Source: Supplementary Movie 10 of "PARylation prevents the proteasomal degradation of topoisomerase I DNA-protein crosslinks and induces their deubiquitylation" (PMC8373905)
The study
The authors track single molecules of topoisomerase I (TOP1), an enzyme that cuts and rejoins DNA, in live human osteosarcoma U2OS cells. They test how drugs affecting TOP1, the proteasome or removal of poly(ADP-ribose) change its behaviour.

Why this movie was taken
It is the camptothecin (CPT, 100 µM) member of a time-course set that also includes DMSO, CPT plus a PARG inhibitor and CPT plus a proteasome inhibitor. CPT blocks TOP1's DNA-rejoining step. Cells were transfected with TOP1-HaloTag and labelled with Janelia Fluor 549 ligand, so the orange signal is tagged TOP1, which the paper describes in the nucleus. Live imaging used a 100× objective with inclined illumination. Four panels, left to right, are labelled 0, 1, 15 and 90 min. The clock at lower left runs from 0.00 to 9.98 sec over 500 frames, about 20 ms apart. Not stated: whether 0 min is just before or at drug addition, whether all panels show the same cell, and whether all four clips have equal length. No scale bar is visible.

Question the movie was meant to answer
Do the number and movement of TOP1 molecules differ between times of CPT treatment, and if so how?

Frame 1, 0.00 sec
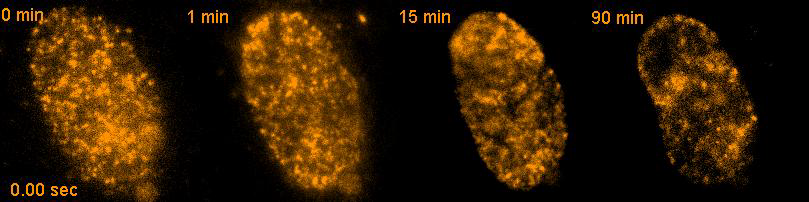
TOP1 relieves the twist that builds up when polymerases open DNA. It nicks one strand, holding the cut end through a covalent bond to its active-site tyrosine, lets the helix rotate, then reseals and leaves. From other work, most TOP1 cycles quickly between diffusing, brief chromatin binding and this short-lived cleavage complex, and it often concentrates in nucleoli. CPT slots into the nick and blocks resealing, so it should hold TOP1 on DNA; cells can then remove trapped enzyme, partly through the proteasome. The clips ask whether TOP1 slows down, and whether it is lost, as treatment lengthens.

At this first instant, tagged TOP1 fills the nucleus in all four clips. At 0 and 1 min it forms many puncta over a diffuse haze, which probably mixes mobile and out-of-focus molecules; the dense patch at 0 min could be a nucleolus, but nothing marks one. At 15 min TOP1 lies in a clumpy network with darker gaps, and at 90 min it is sparser, with wider voids. That fits redistribution and later loss, but bleaching, focus or display scaling could contribute. The similar nuclear outlines suggest one cell throughout. Signals overlap too much to count molecules, and a single frame cannot separate bound from moving TOP1.

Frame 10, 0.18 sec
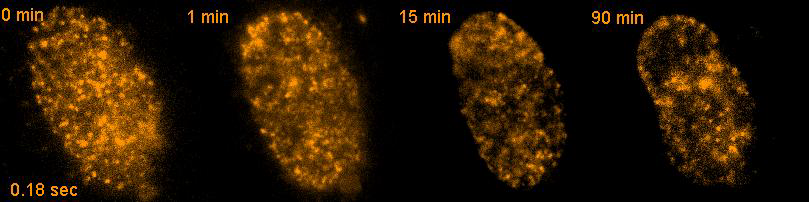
At 1 and 15 min, TOP1 largely stays where it was for 0.18 s, as trapping by CPT predicts, while at 0 min it has mostly rearranged. The fine pattern of puncta keeps a correlation with itself of about 0.80 at 1 min, 0.83 at 15 min and 0.67 at 90 min, but only 0.38 at 0 min. Freely diffusing nuclear proteins of this size typically cover about a micrometre in that time, so the steady sites probably hold chromatin-bound TOP1. However, a crowded site could look just as steady if molecules kept exchanging.

The 15 min signal falls by about a third, far too fast for proteasomal removal. Bleaching is the likely cause, perhaps with some dye blinking. Signal drops about 15% at 1 min and 7% at 0 min.

At 90 min, TOP1 signal brightens in the central band while a streak near one edge weakens and the total barely changes, so flicker or movement in and out of focus could explain both. The 15 and 90 min nuclei now look closer in signal only because 15 min has faded, so this says nothing about late loss.

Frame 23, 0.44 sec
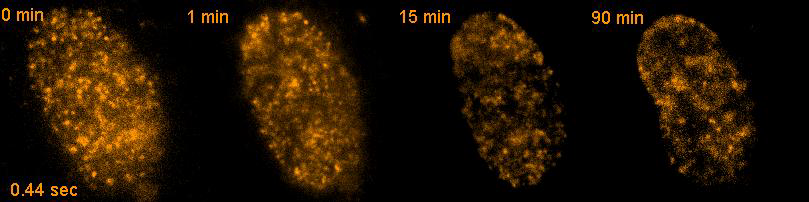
At 90 min, TOP1 behaves differently at neighbouring sites. One bright clump in the central band loses about two-thirds of its signal within 0.1 s and then barely stands out, while a cluster beside it and another at the indented nuclear edge hardly dim and keep their places. Uniform bleaching alone would not pick out one site, so TOP1 molecules there probably left, moved out of focus or lost dye signal by chance. Known CPT-trapped complexes last far longer than this, so the fading clump was probably not made up only of stably trapped, fluorescent enzyme. The steadier clusters are better candidates for trapping, although exchange could also maintain them. The central brightening I noted earlier has partly reversed, so it was not lasting recruitment.

At 15 min, TOP1 signal thins to about half of its starting level, most clearly mid-nucleus, while patches toward both poles persist; bleaching remains the likeliest main cause. At 1 min the signal is down to about 70%, yet most of the punctate pattern holds still, whereas at 0 min it keeps reshuffling. Puncta still crowd both nuclei too densely to follow single molecules.

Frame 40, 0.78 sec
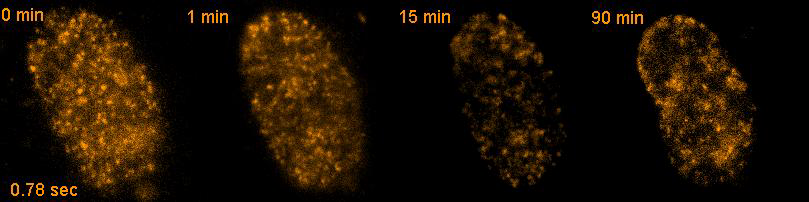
At 0 min, TOP1 seems to be a mixed population: about half of the brightest puncta are no longer in place 40 ms later, while a few hold position, including one near the nuclear edge that stays recognisable for all 0.34 s. The fast turnover fits molecules diffusing, touching chromatin briefly and leaving, with noise and focus adding flicker. At 1 min, about two-thirds are still in place after 40 ms and over half after 0.1 s, so more TOP1 there is probably bound, as CPT should cause. The dense patch at 0 min persists while its fine grain changes, so enrichment there need not mean trapping.

TOP1 signal is falling in every clip, to roughly 70% of its start at 0 min, 55% at 1 min and 80% at 90 min, but to about 27% at 15 min, where scattered puncta remain mainly toward the poles and edges. One guess is that the less mobile TOP1 at 1 and 15 min is not replaced by unbleached molecules, though laser power, focus or scaling could differ too.

At 90 min, puncta near one edge appear and vanish within about 0.15 s, so the brighter final haze is probably flicker rather than new recruitment.

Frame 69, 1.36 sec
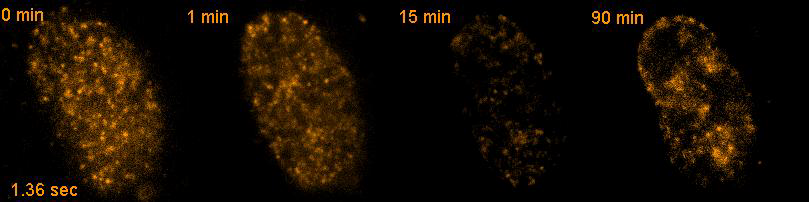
At 90 min, TOP1 appears to form two populations: fixed sites within a shifting pool. A compact punctum in the lobe beyond the central band, a cluster in that band and sites along the indented edge stay recognisable for all 0.58 s, as they have since the start. Around them the haze rearranges within about 0.1 s, and a clump at the opposite edge is largely gone by the next 0.1 s. The steady sites probably hold chromatin-bound TOP1, while the haze fits molecules that still diffuse despite CPT, with flicker and focus adding to it. Persistence this short cannot separate drug-trapped complexes from ordinary binding lasting a second or so, or from sites that are refilled.

At 15 min, TOP1 signal keeps fading and is now mostly weak puncta, consistent with bleaching without much replacement. At 1 min TOP1 still fills the nucleus but has lost half its starting signal; its puncta stay far steadier than at 0 min, which again suggests binding. At 0 min, the dense patch has become less distinct, which weakens my nucleolus guess.

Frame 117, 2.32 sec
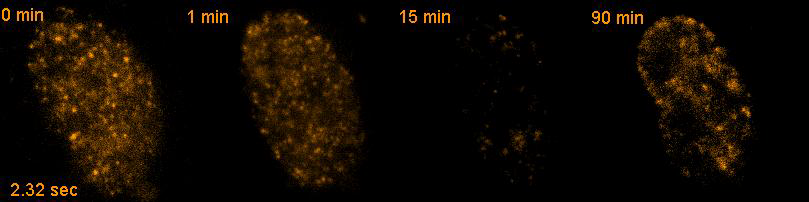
At 90 min, some TOP1 stays put for seconds while the pool around it keeps moving. The compact punctum between the central band and the far pole holds its position for the full 0.96 s, making 2.3 s since the start, as does a site on the indented nuclear edge. A freely diffusing molecule would have travelled micrometres by then, so TOP1 at both sites is probably chromatin-bound, although refilling of a fixed site remains possible. The central clump is less simple: its signal dims, recovers near 2.00 s and weakens again, which suggests fluctuating occupancy or focus rather than a fixed set of molecules. On the opposite edge, TOP1 signal emerges after about 1.84 s and lasts to the end, too briefly to call stable trapping.

At 15 min, TOP1 signal is nearly gone except for a persistent cluster toward one pole, probably slow or bound molecules not yet bleached. Signal has fallen to about 44% of its start at 0 min and 35% at 1 min, so loss is general and only fastest at 15 min. At 1 min, TOP1 puncta remain steadier than at 0 min as they dim.

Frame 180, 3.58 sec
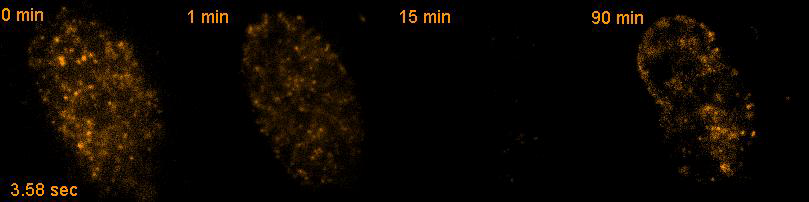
At 0 min, TOP1 gathers at some sites for a few tenths of a second and then disperses. One cluster near mid-nucleus is recognisable from about 2.52 to 2.96 s and gone by 3.16 s, and another toward one pole appears by 3.36 s and brightens by 3.58 s. This fits transient chromatin binding or brief crowding better than lasting trapping.

At 90 min, the compact punctum beyond the central band keeps its place throughout, now for over 3.5 s, and TOP1 near the narrow pole tightens into a steady clump from about 2.8 s. Both are probably bound or continually refilled. The voids in both halves keep recurring, so TOP1 seems depleted there. In other work CPT rapidly clears TOP1 from nucleoli (PMC5546437), so nucleoli are one guess for them.

At 15 min, the last polar cluster fades to traces by about 3.5 s, leaving the nucleus almost dark, most likely bleached rather than emptied of TOP1. Signal at 1 min is down to about a fifth, against 36-40% at 0 and 90 min. The clips with the steadiest TOP1 thus fade fastest, which fits trapped, bleached molecules not being replaced, although the surviving 90 min signal shows that longer exposure does not simply mean faster fading.

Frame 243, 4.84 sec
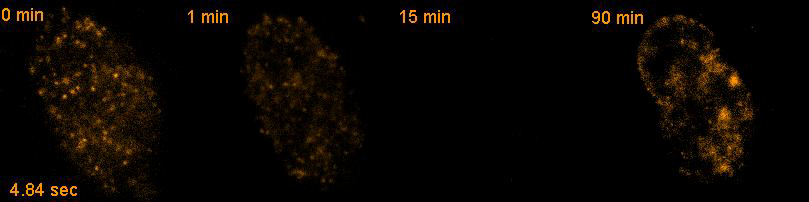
At 90 min, the TOP1 punctum that had stayed between the central band and the far pole since the start loses most of its signal from about 4.5 to 4.8 s. After more than 4 s in one place, such a short loss fits bleaching, release or focus change affecting one or a few bound molecules. A cluster near the indented edge persists from about 3.80 to 4.42 s, then weakens by 4.64 s. By 4.84 s, TOP1 signal has concentrated sharply at two sites, one at the opposite edge and one in the narrower half, where a diffuse patch was already forming. The whole nucleus also brightens by about a quarter after 4.26 s, which gathering within the focal plane would not produce, so drift of TOP1 into focus probably contributes; this is too new to call trapping.

The round void in the wider half keeps its dark core within a thin TOP1 rim, so it remains a candidate nucleolus. The mid-nuclear void changes shape within 0.2 s, too fast for a nucleolus, so I was wrong to treat every void as lasting depletion.

At 15 min the last faint puncta disappear. At 0 and 1 min the haze dims, probably by bleaching, while many puncta remain visible, steadier at 1 min.

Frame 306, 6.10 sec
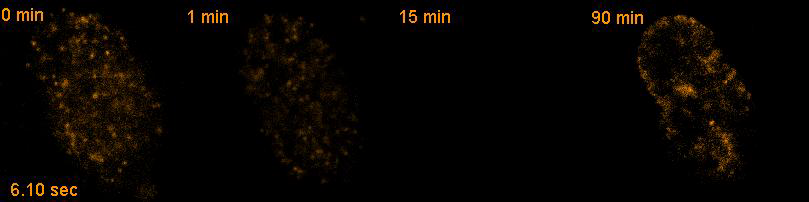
At 90 min, the two sharp TOP1 concentrations seen at 4.84 s are gone by 5.04 s, so they were brief crowding or a focus effect rather than stable trapping. TOP1 signal returns at nearly the same spot on the nuclear edge from about 5.48 to 5.88 s, then weakens. That recurrence suggests a site that molecules repeatedly visit, though chromatin moving through focus could look similar.

A compact punctum in the narrower half behaves differently. A spot there is lost near 5.0 s, returns by about 5.2 s and then holds position to the end while the surrounding haze rearranges. TOP1 there is probably chromatin-bound, but 0.9 s cannot establish a CPT-trapped complex. A broader patch in the central band brightens only from 5.88 s, consistent with continuing redistribution of mobile TOP1. TOP1 haze also spreads into the round void between about 5.6 and 6.0 s, reaching roughly half the nuclear average, so this void is accessible too and is a weaker candidate nucleolus.

Signal declines at 0 and 1 min, probably by bleaching. TOP1 puncta keep reshuffling at 0 min, but at 1 min most of the pattern still holds over 0.1 s. The 15 min nucleus stays dark, with no visible recovery of fluorescent TOP1.

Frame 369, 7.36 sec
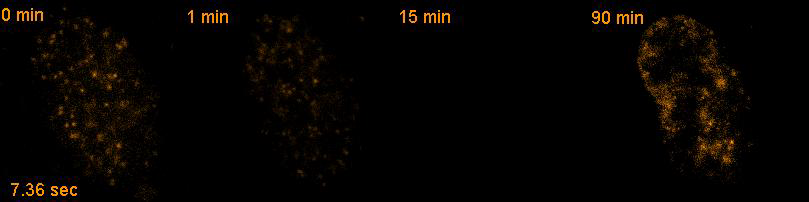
At 90 min, TOP1 keeps redistributing around a few longer-lived sites. The compact punctum in the narrower half holds position to the end, extending its residence to about 2.1 s, even though haze gathers around it from 7.16 s. A second site nearer the narrow pole persists from about 6.5 s to 7.36 s. Both probably include chromatin-bound TOP1, but neither lasts long enough to demonstrate CPT trapping, and refilling could sustain them.

The mobile pool shifts faster. The central-band clump disperses by 6.94 s, while TOP1 signal stays gathered at the adjacent nuclear edge. Between 6.94 and 7.16 s, TOP1 signal spreads into part of the mid-nuclear void, so that void too is accessible rather than a fixed compartment. The round void in the wider half is dark again after about 6.2 s.

At 0 min, bright clusters come and go within about 0.2 s, and little of the fine pattern survives 0.1 s (correlation about 0.36). At 1 min, dim as it is, more survives (about 0.62), so TOP1 there still looks less mobile. As the haze thins in both, puncta become easier to separate. The 15 min nucleus stays dark.

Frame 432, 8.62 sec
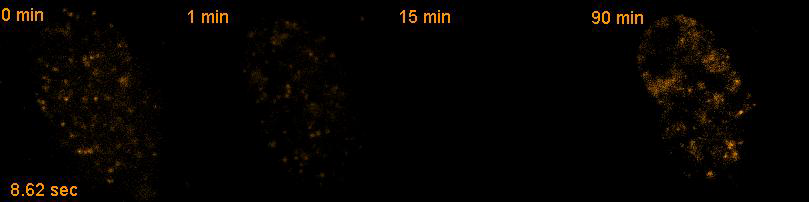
At 90 min, TOP1 is now spread over more compact sites, several of which outlast the rearranging haze. The long-lived punctum in the narrower half finally fades at about 8.3 s, after some 3 s in place. A cluster nearer the edge opposite the indentation continues from 7.36 to 8.00 s, is nearly lost at 8.20 s, then is back in place at 8.40 and 8.62 s. That gap argues for rebinding, dye blinking or focus change at a fixed site over one unbroken set of visible molecules.

Further along the same edge, TOP1 brightens sharply at 8.00 s. The brightness quickly drops, but a smaller spot remains to 8.62 s, as does a neighbouring punctum. Crowding may have left a few chromatin-bound molecules, though CPT trapping remains unproven. A mid-nuclear patch also persists from 7.78 s, whereas a bright cluster in the central band lasts under 0.4 s. The round void stays largely dark.

Bleaching has probably thinned the 0 and 1 min signal to below a tenth of its start. TOP1 puncta keep reshuffling at 0 min, while those at 1 min hold their places better. The 15 min nucleus shows no recovery.

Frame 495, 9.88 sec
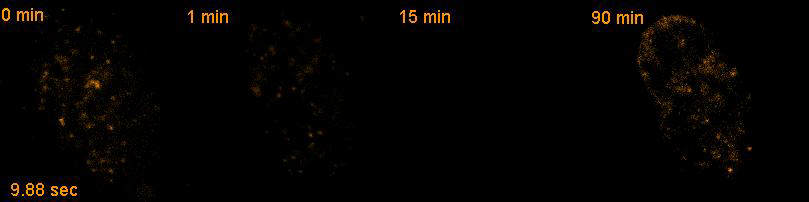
At 90 min, TOP1 leaves several of the sites it had held, each on its own schedule. The cluster in the narrower half, opposite the indentation, strengthens by 8.84 s, stays until 9.46 s, weakens and is almost gone by 9.88 s. A compact punctum at the nearby edge keeps its place to about 9.6 s, some 1.6 s in all, and is missing at 9.68 s; such an abrupt loss fits unbinding or bleaching of one or a few molecules. Further along, an edge site peaks at 9.24 s, fades and partly returns, again suggesting revisiting.

TOP1 briefly enters the mid-nuclear void at 9.24 s. From 9.04 s the round void looks wider as neighbouring haze thins, so its apparent boundary is not fixed, which further weakens my nucleolus guess.

At 0 min puncta still regroup, at 1 min only weak but steadier ones remain, and 15 min stays dark. Overall, these clips show mixed TOP1 residence with a clear difference: the punctate pattern turns over fastest at 0 min and is steadier at 1, 15 and 90 min, as CPT trapping would produce. They still cannot give molecule numbers, or separate trapped complexes from longer ordinary binding, without tracking and bleaching correction.

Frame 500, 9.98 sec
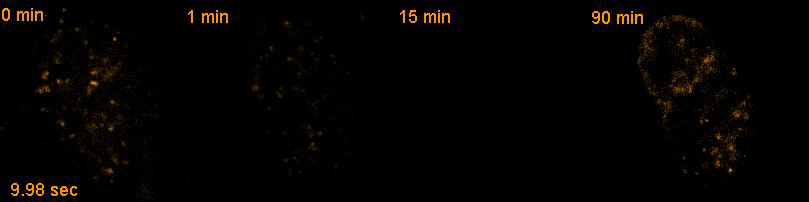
At 90 min, TOP1 still shows both behaviours in the last 0.1 s. In the narrower half, a mid-nuclear punctum keeps its place in every frame; a second appears beside it at 9.94 s and stays. A site nearer the edge, one at the narrow pole and the central-band cluster also hold, so each probably includes chromatin-bound TOP1. Two bright spots at the edge last only about one frame, as expected for molecules diffusing through focus, though blinking would look similar. Another edge spot sharpens at 9.92 s, then broadens and shifts slightly inward by 9.98 s, suggesting local movement or more than one molecule rather than a fixed complex.

At 0 min, a mid-nuclear cluster also persists while its neighbours flicker, so short-term persistence at one site is not specific to CPT; it is the share of steady TOP1 that separates the clips. TOP1 remains faint at 1 min and undetectable at 15 min. Brightness does not change steadily with treatment time and is confounded by bleaching, so it supports neither progressive trapping nor loss of TOP1; the steadiness of the puncta is the better evidence for binding.

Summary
TOP1 nicks DNA, lets it unwind and reseals it; CPT blocks resealing and should hold the enzyme on chromatin. In all four clips, tagged TOP1 appears as a shifting pool plus steadier sites, but their balance differs. At 0 min, TOP1 puncta crowd the nucleus and turn over quickly: about half of the brightest are not in place 40 ms later. TOP1 at 1 min fills the nucleus similarly, yet its puncta are much steadier, then dim to weak spots by 9.98 s. At 15 min, TOP1 starts as an equally steady clumpy network that is scattered by 0.78 s, almost dark at 3.58 s and absent by about 4.84 s. At 90 min, TOP1 is patchier, around shifting voids; several sites hold for about 1-3 s and one for over 4 s, probably as chromatin-bound molecules, although refilling would look alike. Signal falls in every clip, to half in about 0.4 s at 15 min, 1.0 s at 1 min, 1.4 s at 0 min and 2.3 s at 90 min. This is too fast for proteolysis and most likely reflects bleaching, with blinking and focus contributing.

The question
Movement: yes. Over 0.1 s the fine TOP1 pattern keeps a correlation with itself of about 0.47 at 0 min, 0.82 at 1 min, 0.85 at 15 min and 0.73 at 90 min (first 1.6 s). In the DMSO series it stays near 0.5-0.6 at all four times, so TOP1 slows within a minute of CPT, as trapping on DNA predicts. The CPT series with a PARG or proteasome inhibitor also rise by 1 min. The 90 min value may mean partial release or only a sparser signal. This is one nucleus per series; focus could contribute, and steadiness cannot separate trapped complexes from long ordinary binding.

Number: not answerable here. Sparser signal at 90 min fits later loss, but overlapping puncta, unequal fading and unknown display scaling prevent counting. Single-molecule tracks, bleaching correction and more cells would be needed.

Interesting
First, TOP1 signal disappears fastest at 15 min and next fastest at 1 min, the two clips with the steadiest TOP1. Trapped TOP1 might bleach without replacement, but illumination, earlier light exposure or a display black level hiding dim signal could also explain it, and 90 min fades slowly although fairly steady. Confidence in the difference is high, in the cause low. Test: repeat with fixed laser dose in fresh cells, using FRAP and an immobile HaloTag-histone control.

Second, at 90 min a round region in the wider half is TOP1-poor for most of 3.58-9.98 s, with a thin rim outside it. It could be a nucleolus that TOP1 has left, as CPT causes in other work (PMC5546437), but haze crosses it at about 5.6-6.0 s and its boundary shifts. Confidence in depletion is moderate, in identity low. Test: co-image a nucleolar marker before and during CPT.

Third, TOP1 signal returns to some 90 min sites after gaps (7.36-8.62 s; edge sites, 4.84-5.88 s). They could be repeated binding sites, but blinking or focus change is plausible. Confidence is low. Test: sparse two-colour HaloTag labelling with chromatin tracking, plus catalytically inactive TOP1.

